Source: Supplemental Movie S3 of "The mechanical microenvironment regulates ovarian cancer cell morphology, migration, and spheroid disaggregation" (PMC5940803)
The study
The authors grow human epithelial ovarian cancer cells on fibronectin-coated polyacrylamide gels of different stiffness and examine cell shape, contractile force, movement and the behaviour of multicellular spheroids.

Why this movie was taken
It is a local-stretch test on SKOV3.ip1, a highly metastatic subclone of SKOV3 derived from intraperitoneal metastases. Phase contrast, single panel, no fluorescent marker. Cells adhere overnight to the gel (25 kPa in the matching SKOV3 assay). A glass microneedle with a hooked, rounded tip is lowered onto the gel about 20 µm from a migrating cell, then the gel is pulled about 20 µm, perpendicular to the cell's axis of migration, and held. The bright object at right in the last frame is probably this needle. Images are taken before and during the stretch; the paper gives one image per minute and an 80 min stretch for the SKOV3 assay. No clock or scale bar is visible in the two frames checked, and the frame at which pulling starts is not stated.

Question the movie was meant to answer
Does pulling on the gel near a migrating cell affect its shape or direction of movement, and if so how and when?

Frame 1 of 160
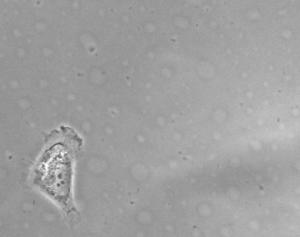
A single SKOV3.ip1 ovarian cancer cell sits on a fibronectin-coated elastic gel, polarised as a crawling cell would be. A thin, ruffled lamellipodium fans out at the upper end, the thicker granular body holding the nucleus and vesicles lies behind it, and the opposite end narrows to a tail that is probably still anchored. One frame cannot show movement, but this asymmetry predicts travel toward the ruffled end.

In crawling cells generally, Rac- and Arp2/3-driven actin assembly pushes the front membrane outward, integrins bind fibronectin and mature into focal adhesions, and myosin II pulls on those adhesions to haul the body forward and free the rear. The same adhesions work as force sensors: tension unfolds talin, recruits vinculin and activates FAK and Src, so a cell can read how strongly its substrate resists or pulls. This experiment asks whether tension imposed from one flank can override the existing front–rear axis and make the cell build a new front.

The gel appears not yet pulled. The broad, blurred shadow on the cell's right flank is probably the needle held above the focal plane, and no tip is seen engaging the surface. The cell therefore offers a baseline, with its protrusion directed roughly perpendicular to the expected pull.

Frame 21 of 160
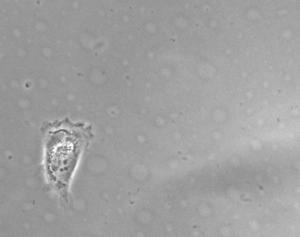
The cell crawls in the direction its ruffled front predicted, completing one advance-and-release cycle on gel that has not yet been pulled, since specks on the gel hold their positions. The dark spots in the body, probably nucleoli, move steadily toward the front and the tail follows, so the whole cell is translocating.

The lamellipodium gains less ground but widens into a nearly flat front. Its ruffles first reach out on the needle-side corner, the opposite corner spreads briefly around frame 9, the needle-side corner leads again from frames 11 to 17, and both are out by frame 21, as expected if actin assembly and adhesion are renewed patch by patch along the edge. The angular flank away from the needle stays out until about frame 16, then draws in by about frame 19, leaving a slimmer, more symmetrical wedge. This late, quick retraction suggests that a lateral adhesion let go under myosin II tension.

Because the front already extends toward the needle side without stretch, only a sustained turn later would count as a response.

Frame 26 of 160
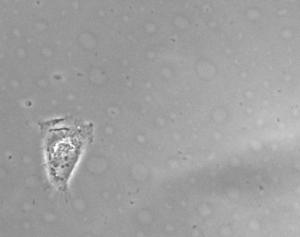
The cell is now moving mainly by drawing in its rear while the front reworks its edge, still on unpulled gel, since the gel-bound specks stay in place. The tail shortens over these frames, leaving only hair-like strands where it had been attached. These are probably retraction fibres, membrane tethers left on remaining adhesions as myosin II tension pulls the rear off the fibronectin. The nucleoli shift slightly forward, so the body follows.

At the front, the continuous row of small ruffles breaks in two by frame 24. The half away from the needle then merges into one long, smooth fold by frame 26, probably a sheet of lamellipodium lifting where it has not adhered firmly. The needle-side corner stays spread but thin. A dark line behind the front persists and straightens; it may be a transverse actin bundle or an older fold, which phase contrast cannot distinguish.

Ruffling has thus shifted sides without any stretch, while the cell's axis has not turned.

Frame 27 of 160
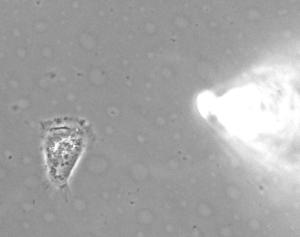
The cell keeps its front-rear axis as the needle comes down beside it, so this is the last stage before, or the very start of, the mechanical stimulus. The rounded tip now lies out beyond one flank of the cell, slightly ahead of its front and more than a cell length away. Gel-bound specks, including those between cell and needle, hold their positions, so no pull is measurable yet. Loose particles ahead of the cell shift away from the needle, but they were already drifting in the preceding frames, so they do not show how strongly the descending needle stirred the medium.

The front remodels again: the long fold on the far half is replaced by a row of small ruffles spanning the whole edge, while the dark ruffle at the needle-side corner sits further inward, leaving only a faint thin sheet outside it. The lifted membrane has probably collapsed back as new actin-driven ruffles formed. The tail shortens slightly, still trailing a retraction fibre. Similar front remodelling preceded the needle, so none of this can be credited to stretch.

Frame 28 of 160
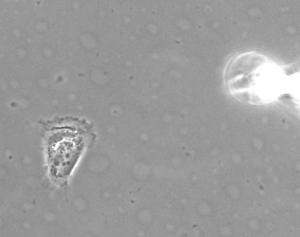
The cell is now on stretched gel: this is the first frame in which the substrate itself has moved. Specks between cell and needle shift toward the needle and those closer to it shift further, while specks on the far side of the cell and behind it barely move. This gradient is what a local pull on an elastic sheet should give. The cell's flanks therefore ride on unequally displaced gel, so its adhesions are probably loaded mainly on the needle side.

The nucleoli shift slightly toward the needle, about as far as the nearby gel, which suggests passive carriage rather than steering. The front-rear axis holds.

At the needle-side corner, the faint thin sheet now carries dark ruffles that continue down the flank. This could be early tension-triggered Rac and actin activity, but that corner ruffled before stretch and the sheet was already spread. The opposite corner also extends slightly, so a directed response is not yet shown.

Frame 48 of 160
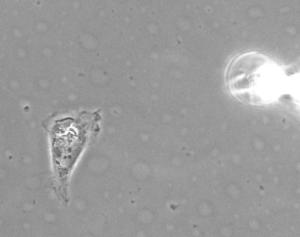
On held stretch, the cell stops advancing and begins to concentrate protrusion at its needle-side front corner, though it has not yet turned. Gel-bound specks and the needle stay put, so the stretch is sustained. Ruffles still span the front at frame 31. A thin sheet spreads from the needle-side corner by frame 38, and by frame 48 it is a squared lobe with ruffles along its outer edge. The far corner draws slightly inward and its ruffles fade. Adhesions loaded by the pull probably favour Rac-driven actin assembly there, but this corner also led before stretch, so persistence is the stronger evidence.

The nucleoli keep moving along the old heading at their pre-stretch pace until about frame 36, then halt and edge slightly back. The rear re-extends over the same period, from about frame 32, first as small ruffled processes, then as a tapered tail reaching along the track of its earlier retraction fibre. The body narrows and its flanks brighten as they probably thicken under tension. The cell thus changes from translocating to elongating; membrane re-spreading along fibronectin or leftover tethers could explain the tail without a reversal of polarity, and tail traction may be what holds the nucleus back.

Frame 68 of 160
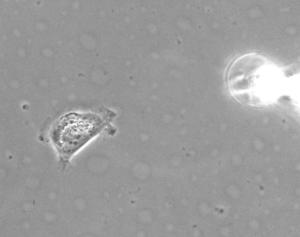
The cell now turns toward the pull, about 35 frames into the held stretch: it first extends a protrusion on the needle side, then releases its old tail. From frame 48 to 60 the needle-side corner reaches out as a thin, ruffling process and broadens into a lobe, while the nucleoli slip slightly backward, as if the cell were stretched between the new lobe and the old tail. The tail then draws in abruptly, starting by frame 61 and almost complete by frame 62, leaving short retraction fibres. The body rounds up, and by about frame 66 the nucleoli have jumped forward, mostly along the old heading and a little toward the needle.

The speed suggests stored myosin II tension recoiling once the rear adhesions failed, so the re-extended tail was no polarity reversal. The straight, bright edge between the rear and the new lobe is probably a contractile actin arc strung between two remaining adhesions.

By frame 68 the long axis tilts toward the needle, yet small ruffles persist on the opposite flank. Polarity is biased rather than settled, and a spontaneous turn remains possible.

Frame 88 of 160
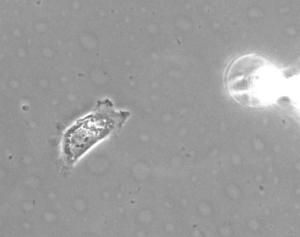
The cell now concentrates its protrusion into a dominant front on its needle-side end, settling much of the competition seen at frame 68. The opposite flank loses its ruffles by frame 75 and becomes a smooth, bright margin with fine strands outside it, probably retraction fibres left by a contracting edge. The paired needle-side processes meanwhile merge into a broad, ruffling fan. The rear keeps a small ruffling patch until about frame 83, which then shrinks to faint remnants, while tiny processes appear on the far flank near the rear at frames 87–88.

The body elongates along a diagonal between its old heading and the pull. The nucleoli drift toward the needle, and also slide back toward the rear patch until about frame 84 before moving forward again, while the nearby gel specks stay still, so this is active movement. Rac-driven assembly is probably strongest at the front while myosin II tension quiets the sides, including the still-taut flank facing the needle.

From frame 85 the fan splits into one lobe along the former heading and one pointing toward the needle. The turn is therefore sustained but incomplete, and one cell cannot exclude a spontaneous turn.

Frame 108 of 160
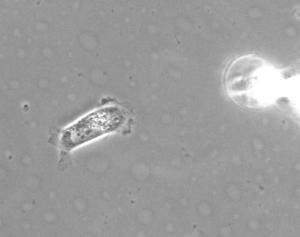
The cell swings its long axis further toward the pull, by about 15–20° more by frame 101, but it is reorienting more than travelling. Between frames 88 and 101 the old tail corner draws up toward the body, leaving retraction fibres, and the body straightens into a narrow bar. Both flanks are now smooth, bright and nearly parallel, consistent with myosin II tension along actin bundles on each side, while protrusion is confined to the ends.

At the needle-side end, the two lobes give way to a fan by frame 98, then to ruffles that shift from corner to corner. This front is maintained but gains little ground, and the nucleoli move mainly along the old heading, with little net progress toward the needle.

The opposite end opens a new ruffling sheet from about frame 89, at the corner away from the needle, and keeps it to frame 108, so the dominance of the needle-side front at frame 88 is contested again. The rear sheet probably competes for actin assembly and traction, stalling advance. Nearby gel specks hold still, so the added turn is active; alignment with the pull is clearer than directed migration.

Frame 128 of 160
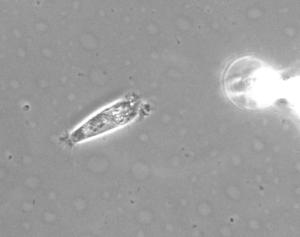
The cell ends the competition between its two ends, and its body now travels along the turned axis. The rear ruffling sheet persists at frame 111 but has collapsed by frames 112–113, leaving thin retraction fibres. The nucleoli, almost still until then, move toward the needle-side front from about frame 113 to 124, mostly toward the needle. Rear adhesions probably failed under myosin II tension, letting the body recoil forward. This fits the idea that the rear sheet had been holding the cell back, although a strengthening front could equally have pulled it loose.

From then on the rear stays pinned as a narrow, fibre-bearing tail while the cell lengthens and slims between taut flanks. The front keeps exploring, with ruffling processes that lean toward the old heading or toward the needle, and two lobes at frame 128. The nucleoli pause after frame 124, and small processes sprout from the tail again by frames 126–128, so rear protrusion is reduced rather than abolished.

Nearby gel specks hold still, so this is active movement. The axis swings about 10° back toward the old heading around frames 118–121 and then returns, without a net further turn. Directed migration toward the needle side, unclear at frame 108, now has support, though a spontaneous turn remains possible.

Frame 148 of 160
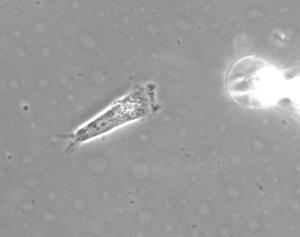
The cell stabilises its front-rear polarity along the turned axis, merging two competing lobes into one broad leading edge. The gap between the lobes fills by frames 132–134, and by frame 138 small ruffles rim the whole front. Ruffling then gathers at the two corners, with a thin sheet between them, and both corners push forward before the rim joins up again by frame 148. Actin assembly is probably now sustained across the front, though still patchy, while myosin II tension keeps the flanks taut; a tiny ruffle on the needle-facing flank at frames 137–140 does not persist.

The rear carries small protrusions until about frame 137, so it still tests for a second front, but these dwindle to two thin retraction fibres by frame 148 as the rear edge draws slightly forward. The nucleoli advance little, so this is mostly frontal spreading into a wedge rather than fast translocation.

The needle creeps toward the cell and then starts back between frames 145 and 148. The gel beside it eases by about a tenth of the original pull and begins to recover, while specks nearer the cell change little, so the stretch is essentially held. The axis stays oblique, with no further turn: the cell holds its new direction without aligning fully with the pull.

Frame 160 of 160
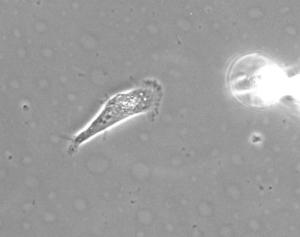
The cell now draws its nucleus and cytoplasm toward the turned front while the rear stays anchored. The nucleoli advance throughout the interval, at about the pace seen before the stretch, first along the oblique axis and after about frame 154 more along the old heading. The rear thins into a dark stalk with its two retraction fibres still attached, turning the body from a bar into a teardrop. Rear adhesions are probably resisting myosin II contraction that squeezes contents forward, storing tension for a later release not seen here.

The front gains little ground. Its ruffles break into patches favouring the old-heading corner at frames 152–154, then reform as a curved rim by frame 160, extending again toward the needle-facing corner. Bright vesicles near it from frame 156 may be macropinosomes, though phase contrast cannot identify them.

The needle and the gel beside it return to about their early-stretch positions and the axis does not turn further. Overall, the cell reoriented toward the pull after a delay, by competing protrusions and rear release rather than instantly. That timing is compatible with a stretch response, but one cell without an unstretched control cannot exclude a spontaneous turn.

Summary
A crawling cell moves by building actin-driven protrusions at its front, gripping fibronectin through integrins, and pulling its body forward with myosin II. The same adhesions can sense force. From frames 1 to 26 this cell crawled nearly straight along its axis on unpulled gel. The needle was down at frame 27, and gel specks showed the pull by frame 28, so stretch lasted about 132 frames, easing by only about a tenth close to the needle before recovering. At one image per minute this would exceed the stated 80 min, so I give times in frames. At the cell the pull was small: gel along the needle-side flank moved by roughly 2% of a cell length, and the far flank much less.

The axis did not turn at once. The nucleus kept its old course until about frame 36, then stalled while protrusion built up at the needle-side corner (frames 38–61) and the tail re-extended. The old tail released at frames 60–62 and the body tilted toward the pull. By frame 108 the cell was a bar between taut flanks, with ruffles at both ends. The rear sheet collapsed by frames 112–113, and the cell then moved along its new axis, with a pause before a further advance at the end. By frame 160 it was a teardrop with one broad front and an anchored tail. Rac, myosin II and adhesion signalling are inferred, not seen.

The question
Partly answered. After the pull, the cell changed shape and its long axis turned by about 45° toward the needle side, stopping short of the pull direction. The turn is clear between frames 27, 68 and 108, and held to frame 160. It was delayed: advance stalled and protrusion became biased first, and reorientation came with rear release about 35 frames into the stretch. The nucleoli also moved toward the needle while the nearby gel stayed nearly still, so this was active migration, although their net path since the pull lies about midway between the old heading and a right-angle turn. Causation is not shown. The needle-side corner already led before stretch (frames 11–21), fluid flow is uncontrolled, and this is one cell without a mock-needle control. Supplemental Movie S2, another cell whose gel is pulled sideways, also turns toward the pull, which makes coincidence less likely but is not a control. In other work, fibroblasts and airway smooth muscle cells move toward higher strain on gradient-stretched membranes, and for fibroblasts this needs integrin and vinculin (PMC11301061).

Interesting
1. The body moved only when the rear let go. Frames 60–62, and again 111–113, show tail or rear-sheet loss followed at once by forward movement of the nucleoli. Rear adhesion may set the delay in this cell. It is not required for a new front: in Movie S2 a lobe favours the pulled side within about 15 frames and becomes the front while the long tail stays attached. Moderately sure. Test: image paxillin and traction together, then cut the tail by laser or inhibit ROCK during stretch.

2. The granular, vesicle-rich region stayed between the nucleoli and the front through the turn (frames 27, 68, 108, 160). The centrosome and Golgi may reorient with the new front, supplying membrane there. The region swung round with the body at tail release, after the needle-side lobe had formed. The position is fairly clear; organelle identity is a guess. Test: label Golgi, centrosome and nucleus, and ask whether they turn before or after protrusion; depolymerise microtubules.

3. The cell protruded at both ends along its new axis (frames 89–111) before one end won. Stretch may set an axis first and a direction later. This is tentative, because the rear also re-extended along its old track. Test: use Rac and RhoA biosensors in many cells, comparing one-sided pulling, symmetric stretch and mock needle placement.

